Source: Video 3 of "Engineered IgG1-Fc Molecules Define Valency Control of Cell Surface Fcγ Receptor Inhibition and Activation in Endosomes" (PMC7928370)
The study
The authors ask how the number of linked Fc domains affects Fcγ receptor (FcγR) signalling, and where in the cell it does so. They follow labelled Fc or IgG together with Syk, a kinase that can bind phosphorylated FcγR signalling motifs, in human monocytic THP-1 cells.

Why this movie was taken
It is the surface-bound IgG case, for comparison with soluble Fc molecules. A THP-1 cell, differentiated toward a macrophage with PMA and expressing Syk-mScarlet, engages a fluid supported lipid bilayer carrying anti-biotin IgG labelled with AF647. TIRF shows only the cell face close to the bilayer. Left panel: IgG-AF647 (grey). Middle: Syk-mScarlet (grey). Right: merge, IgG green and Syk magenta, so overlap looks white. IgG is on the bilayer and so is also present outside the cell. 100 frames, 1 s apart; time since the cell touched down is not stated. Scale bar 5 µm.

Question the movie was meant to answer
How are IgG and Syk distributed over the contact face of the cell, how do they change with time, and how do the two relate to each other?

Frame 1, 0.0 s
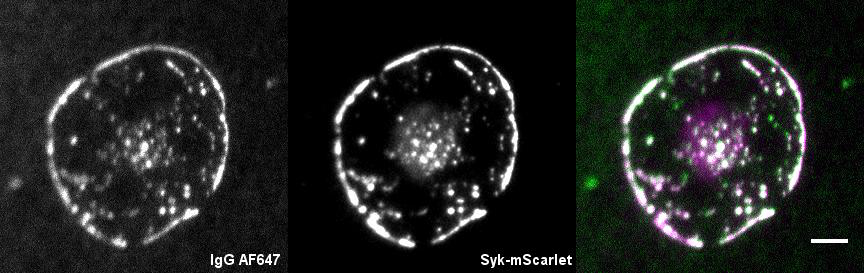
This macrophage-like THP-1 cell has already spread on the bilayer and is engaging IgG as it might an opsonised target. The IgG can diffuse in the fluid bilayer, so Fcγ receptors that bind it can gather it into clusters. In other work, Src-family kinases then phosphorylate the receptors' ITAM motifs, Syk docks through its paired SH2 domains, and its signalling drives actin remodelling and engulfment. A flat bilayer cannot easily be swallowed, so the cell spreads over it instead. The movie asks where receptor-engaged IgG recruits Syk, and whether the two stay together.

Signalling is already under way. IgG is concentrated in a nearly continuous, broken band at the cell margin, in scattered puncta, and in a central group of clusters; between them it is sparser than on the bilayer outside, suggesting the cell has collected it from there. Syk matches most of these structures, so they are probably sites of phosphorylated receptor. The match is incomplete: a few IgG puncta under the cell carry little Syk, perhaps not yet signalling or no longer doing so, and IgG specks outside carry none. The diffuse central Syk lacks matching IgG and is probably cytosolic Syk where the cell body lies close to the bilayer. One frame cannot show which way clusters move.

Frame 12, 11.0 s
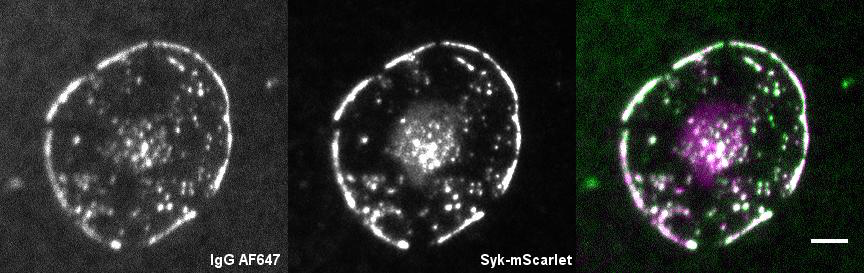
The cell is reorganising its signalling margin faster than its interior. The IgG–Syk band is breaking into shorter segments: new gaps open on the left and top, and the gap at the bottom widens from about 2.0 to 2.7 µm as one band end condenses into a bright knot. At the lower left, a thick patch thins into a narrow arc joined to an inner string of clusters. Most of the margin creeps outward by about 0.2–0.6 µm. Uneven actin-driven protrusion and merging of mobile clusters could produce this. IgG and Syk rearrange together, which fits Syk staying docked on receptor clusters, although individual Syk molecules may still exchange.

Most interior puncta between the margin and the centre creep inward, by about 0.3 µm in 10 s, while specks outside the cell stay fixed. The cell is therefore spreading outward while its receptor clusters drift slowly toward the centre, probably on retrograde actin flow. Diffuse Syk at the centre spreads further, chiefly toward the bottom gap, without matching IgG, probably because more cytoplasm comes close to the bilayer; the display brightens after the first frame, but this spread continues afterwards.

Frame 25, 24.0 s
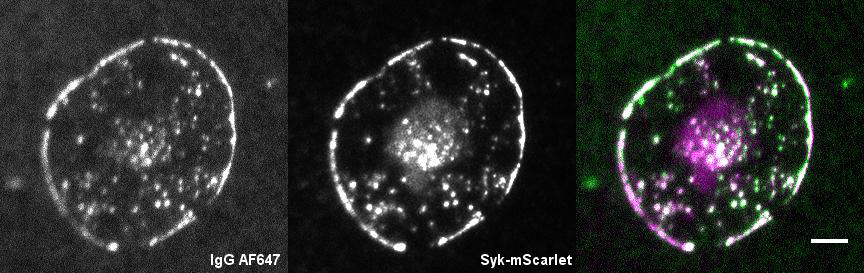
The cell is pushing its signalling margin outward and leaving older receptor clusters behind. At the lower left, the indented arc that joined an inner string of clusters becomes a smooth outer band by about 18 s, while the string moves the other way, inward by about 0.3–0.5 µm, and becomes separated from it. Local actin-driven protrusion probably carries or rebuilds the receptor-rich edge, while the stranded clusters are probably coupled to cortical actin flowing back from it. This suggests how at least some interior puncta arise: they are deposited at the edge and then drift slowly toward the centre, as do most other peripheral puncta in this interval. The stranded clusters retain Syk, so leaving the margin does not promptly end recruitment.

The margin is not simply fragmenting, as the last note implied: the upper-left notch fills with IgG and some Syk, though the left, top and bottom gaps remain. Syk is high relative to IgG along the lower-left band and lower in parts of the upper margin. This could reflect differences in receptor phosphorylation, but bilayer IgG is also dimming at the lower left and not at the upper left, so part of the contrast may be uneven bleaching. The central diffuse Syk broadens a little more.

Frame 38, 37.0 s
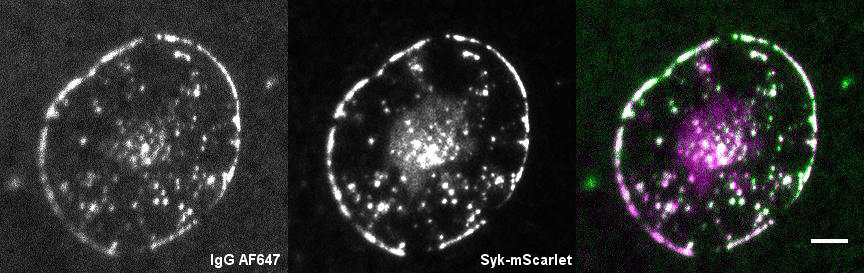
The cell is still spreading, and its advancing edge is shedding receptor clusters in several places, which supports the deposition idea from the lower left. At the lower right, the thick margin splits from about 28 s: a thin IgG–Syk arc moves outward while a row of puncta separates and creeps slightly inward. Along the right margin and at the bottom knot, dense clusters lag as the edge advances, so they become inward-pointing knobs. The left and right edges gain only about half a micrometre. Probably the actin-driven edge keeps engaging fresh IgG, while larger clusters let go of it and couple to actin moving rearward.

Shed clusters keep their Syk. Interior puncta also keep their individual Syk-to-IgG balance as they drift: a small Syk-poor group below and right of the centre stays poor beside Syk-rich neighbours. That suggests locally maintained receptor phosphorylation, or receptor-free IgG in the poor ones, rather than one cell-wide Syk level. Peripheral puncta continue inward by about 0.2 µm in this interval, with none of the neighbouring specks outside the cell moving. Clusters at the centre shift less.

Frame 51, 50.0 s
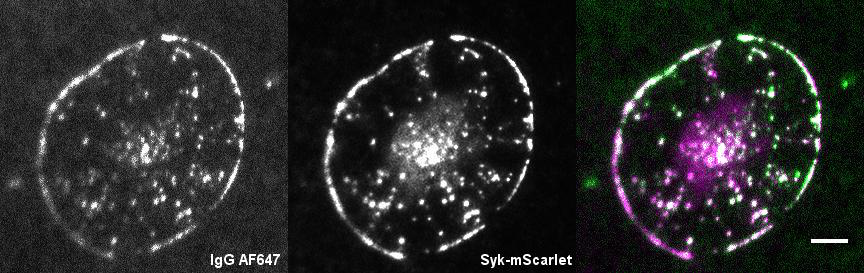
The cell keeps widening its contact, and the knobs left on its inner edge are now becoming separate receptor clusters that move inward. At the bottom, the dense knob reverses and shifts inward by about half a micrometre while the IgG–Syk band moves past it. Along the right margin two clusters also come free and retreat by about 0.4–0.7 µm as the edge advances half a micrometre, and the upper-left edge straightens, leaving puncta behind. The knobs are therefore early stages of shedding: a cluster travels out with the edge, detaches, then heads for the centre. In other work on macrophages over IgG bilayers, FcγR clusters followed this same course (PMC4789268), attributed to retrograde actin. The released clusters still carry Syk, though sparsely in the IgG-rich ones at the right, which were already Syk-poor at the edge.

Near the top gap, a Syk-rich cluster moves inward by roughly 0.7–0.9 µm, trailing a short column of IgG and Syk back to the margin; it moves faster than most neighbours, but in the same general drift. The left gap narrows from about 44 s as a small punctum forms in it, suggesting renewed receptor engagement. The diffuse central Syk becomes longer and more oblique, so the cell body is probably resettling over the bilayer.

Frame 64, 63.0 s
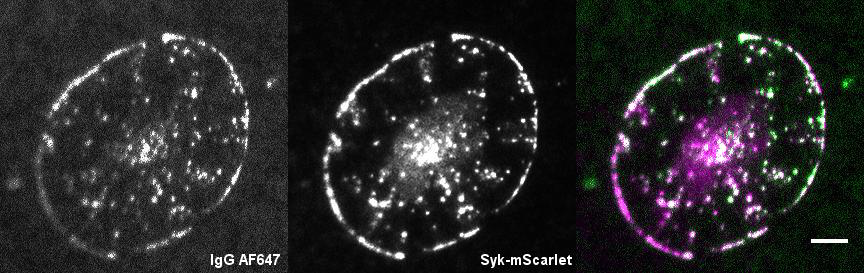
The cell's signalling margin parts again at the left while the opposite side keeps spreading. The gap there had been reduced to a narrow space crossed by faint IgG and a small punctum; it widens from about 53 s and is clear by 56–58 s. Its lower end condenses into a knot that bends inward by about 0.7 µm, and a patch of clusters reaches about 1–2 µm inward from the upper end. Probably rearward actin flow or local contraction pulls apart a weakly joined band of receptor clusters and carries the free ends in. Membrane lifting alone would hide Syk but leave bilayer-bound IgG visible; both are lost from the gap, so the IgG has probably moved with the ends or dispersed.

The new patch and the column near the top are both Syk-rich relative to IgG, so inward-moving clusters keep recruiting Syk, although extra cytoplasm near the bilayer could add signal, and bilayer IgG on the left has dimmed by roughly a quarter. A Syk-rich row also strengthens between the lower-left string and the margin, perhaps along an actin bundle. The right edge advances roughly another half micrometre, while most peripheral interior clusters move the opposite way by about 0.3 µm.

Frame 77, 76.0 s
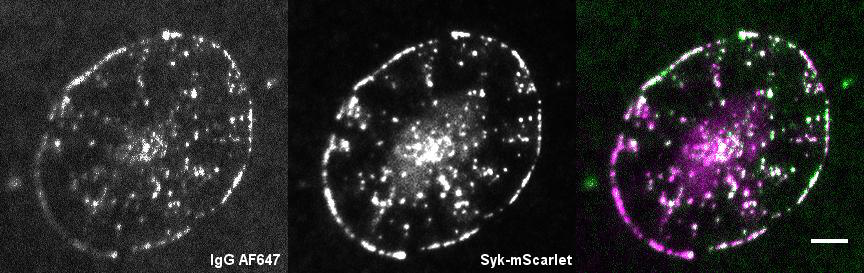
The cell is drawing receptor clusters inward on both sides of its left-hand break, while part of the margin stays in place. The knot below the gap splits: its inner part moves inward by about 1 µm, fairly steadily, while a short IgG–Syk tip remains at the edge, giving a hook. In the patch above the gap, several clusters also move inward by about 1 µm, although one or two hold still. These clusters move faster than most interior ones, so retrograde actin flow may be quicker here or local contraction may add to it; the stationary ones are probably anchored. The displaced knot stays Syk-rich, so recruitment survives this move too.

Elsewhere spreading continues: the right edge gains roughly another half micrometre, its band becomes thinner and more beaded, and upper-right clusters are left inside it. At the top gap, the end of the upper-left band frays into puncta, but the gap stays open. Most interior clusters at left, bottom and right move inward by about 0.3 µm, whereas some near the upper right barely move, so inward transport is widespread but uneven.

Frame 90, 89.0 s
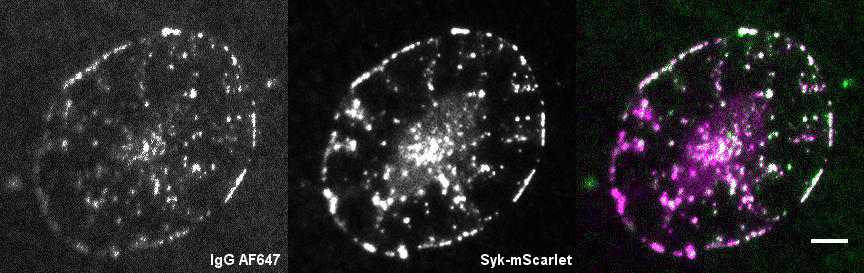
The cell is breaking up its longest signalling band. The Syk-rich lower-left margin thins to beads below the hook from about 78 s. It parts below its thickest segment by about 82 s and above it by 89 s, as that segment shortens into a thick knot, and the bottom margin separates into knots too. Syk condenses there although IgG stays faint, so docked Syk probably moves with its receptors; bilayer IgG on this side has also dimmed by well over a third, which exaggerates the contrast. This could be cluster coalescence or contraction of the cortex linking them; the new knots themselves move little so far.

The opposite side condenses differently: the beaded lower-right band becomes a straight, dense IgG–Syk bar almost 6 µm long, isolated by gaps, and a shorter straight segment forms along the right edge, which gains about another half micrometre. Straightness suggests an edge held taut between anchors, or clusters aligned along an actin bundle. The Syk-rich row inside the lower left becomes beaded. The displaced left-hand knot continues inward by about 0.8 µm, and most shed clusters keep drifting toward the centre by about 0.3 µm without losing Syk. Rapid rearrangement is concentrated at the margin, over this slower inward drift.

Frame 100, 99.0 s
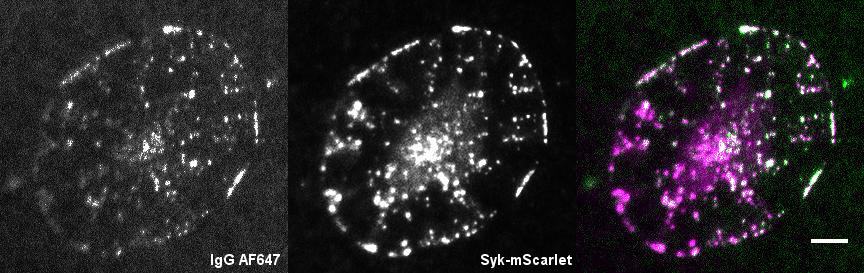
The cell's signalling margin is breaking into separate clusters and straight segments, and many of the pieces are joining the inward drift of the interior. The bottom band, still fairly continuous at 89 s, becomes beaded and by about 96–99 s is a staggered row of IgG–Syk puncta, most of them moving inward by about 0.4–0.9 µm. The lower-left knot splits: its inner part shifts inward by about 0.8 µm while its outer part stays at the edge. The upper-left band parts into two straight segments as clusters between them slip inward, and it separates from the fading left margin, where faint puncta edge outward beyond the withdrawn patch. The lower-right bar shortens from about 6 to 5 µm. Retrograde actin flow, with uneven actomyosin tension, is a likely cause, but actin is not labelled.

The fragments keep their Syk, so the band's breakup does not itself end recruitment. Across the movie, Syk mostly accompanies IgG at the margin and in shed clusters, in varying proportion. Clusters followed for the whole movie between margin and centre moved inward by a median of about 2.5 µm, roughly 1.5 µm per minute, and kept their Syk; those already central moved less. The central diffuse Syk still lacks matching IgG.

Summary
Fcγ receptors on this macrophage-like cell engage mobile IgG in the bilayer and gather it into clusters. In other work, phosphorylated receptors dock Syk, which promotes the actin remodelling behind engulfment; here the flat target permits only spreading. At 0 s IgG and Syk already share a broken marginal band, scattered puncta and central clusters. By 99 s the contact has widened from about 25 to 31 µm, mainly because the right edge advanced about 4 µm; the bottom edge stops by about 50 s and the left by about 76 s.

As the edge advances it leaves behind clusters that keep Syk, clearly from about 24 s. These and most other interior clusters move slowly inward throughout, by a median of about 2.5 µm in the movie (roughly 1.5 µm per minute), while a few, notably at the upper right, barely move. Some pieces move faster: the ends of the left-hand gap, which narrows at 44–52 s and reopens at 53–58 s, and a column near the top. At 78–99 s the lower-left and bottom bands fragment, while straight bars persist at upper left, right and lower right. Retrograde actin flow is the likely carrier, as proposed for FcγR clusters on IgG bilayers (PMC4789268), but actin is unlabelled.

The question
The movie answers much of it. Distribution is clear: IgG and Syk coincide in marginal bands and many discrete clusters, from 0 s onward. Their dynamics are also clear: clusters ride outward with the edge, detach, then drift toward the centre, while the band, long-segmented at first, gives way to knots, beads and bars (76–99 s). Syk stays with IgG as clusters move and split, but in varying proportion; some IgG puncta are Syk-poor, and diffuse central Syk lacks matching IgG. Bilayer IgG dims by about 40% on the left but not the right, probably from uneven bleaching, so late ratios are uncertain. Initial recruitment precedes the movie, and it cannot show receptor phosphorylation, Syk activity or exchange, or provide the soluble-Fc comparison. It also ends before most inward-moving clusters reach the centre.

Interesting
1. Clusters reverse direction when they leave the edge: they travel out with it, then drift inward at about 1.5 µm per minute, keeping Syk for tens of seconds. They may switch from protruding to rearward-moving actin. I am confident about the reversal, but not the coupling. Labelling actin, applying low-dose latrunculin or a myosin inhibitor, and photobleaching Syk would test coupling and exchange.

2. As the margin fails, some band segments become straight bars (lower right and right by about 89 s, upper left by 99 s). These may be edges held taut between adhesions, or clusters aligned on actin bundles that resist the inward drift. The shape is clear; the mechanism is a guess. Imaging F-actin and myosin II, then inhibiting myosin or cutting one end with a laser, would separate these ideas.

3. Clusters on the left are Syk-rich relative to IgG and those on the right IgG-rich, already at 5 s and more strongly by 97 s. The growth of this difference, about 1.6-fold, is what the dimming of bilayer IgG on the left would produce. The initial difference could reflect phosphorylation, but uneven illumination is a serious alternative, so confidence is low. Flat-field and bleaching correction, a membrane marker and phospho-ITAM staining would test this.

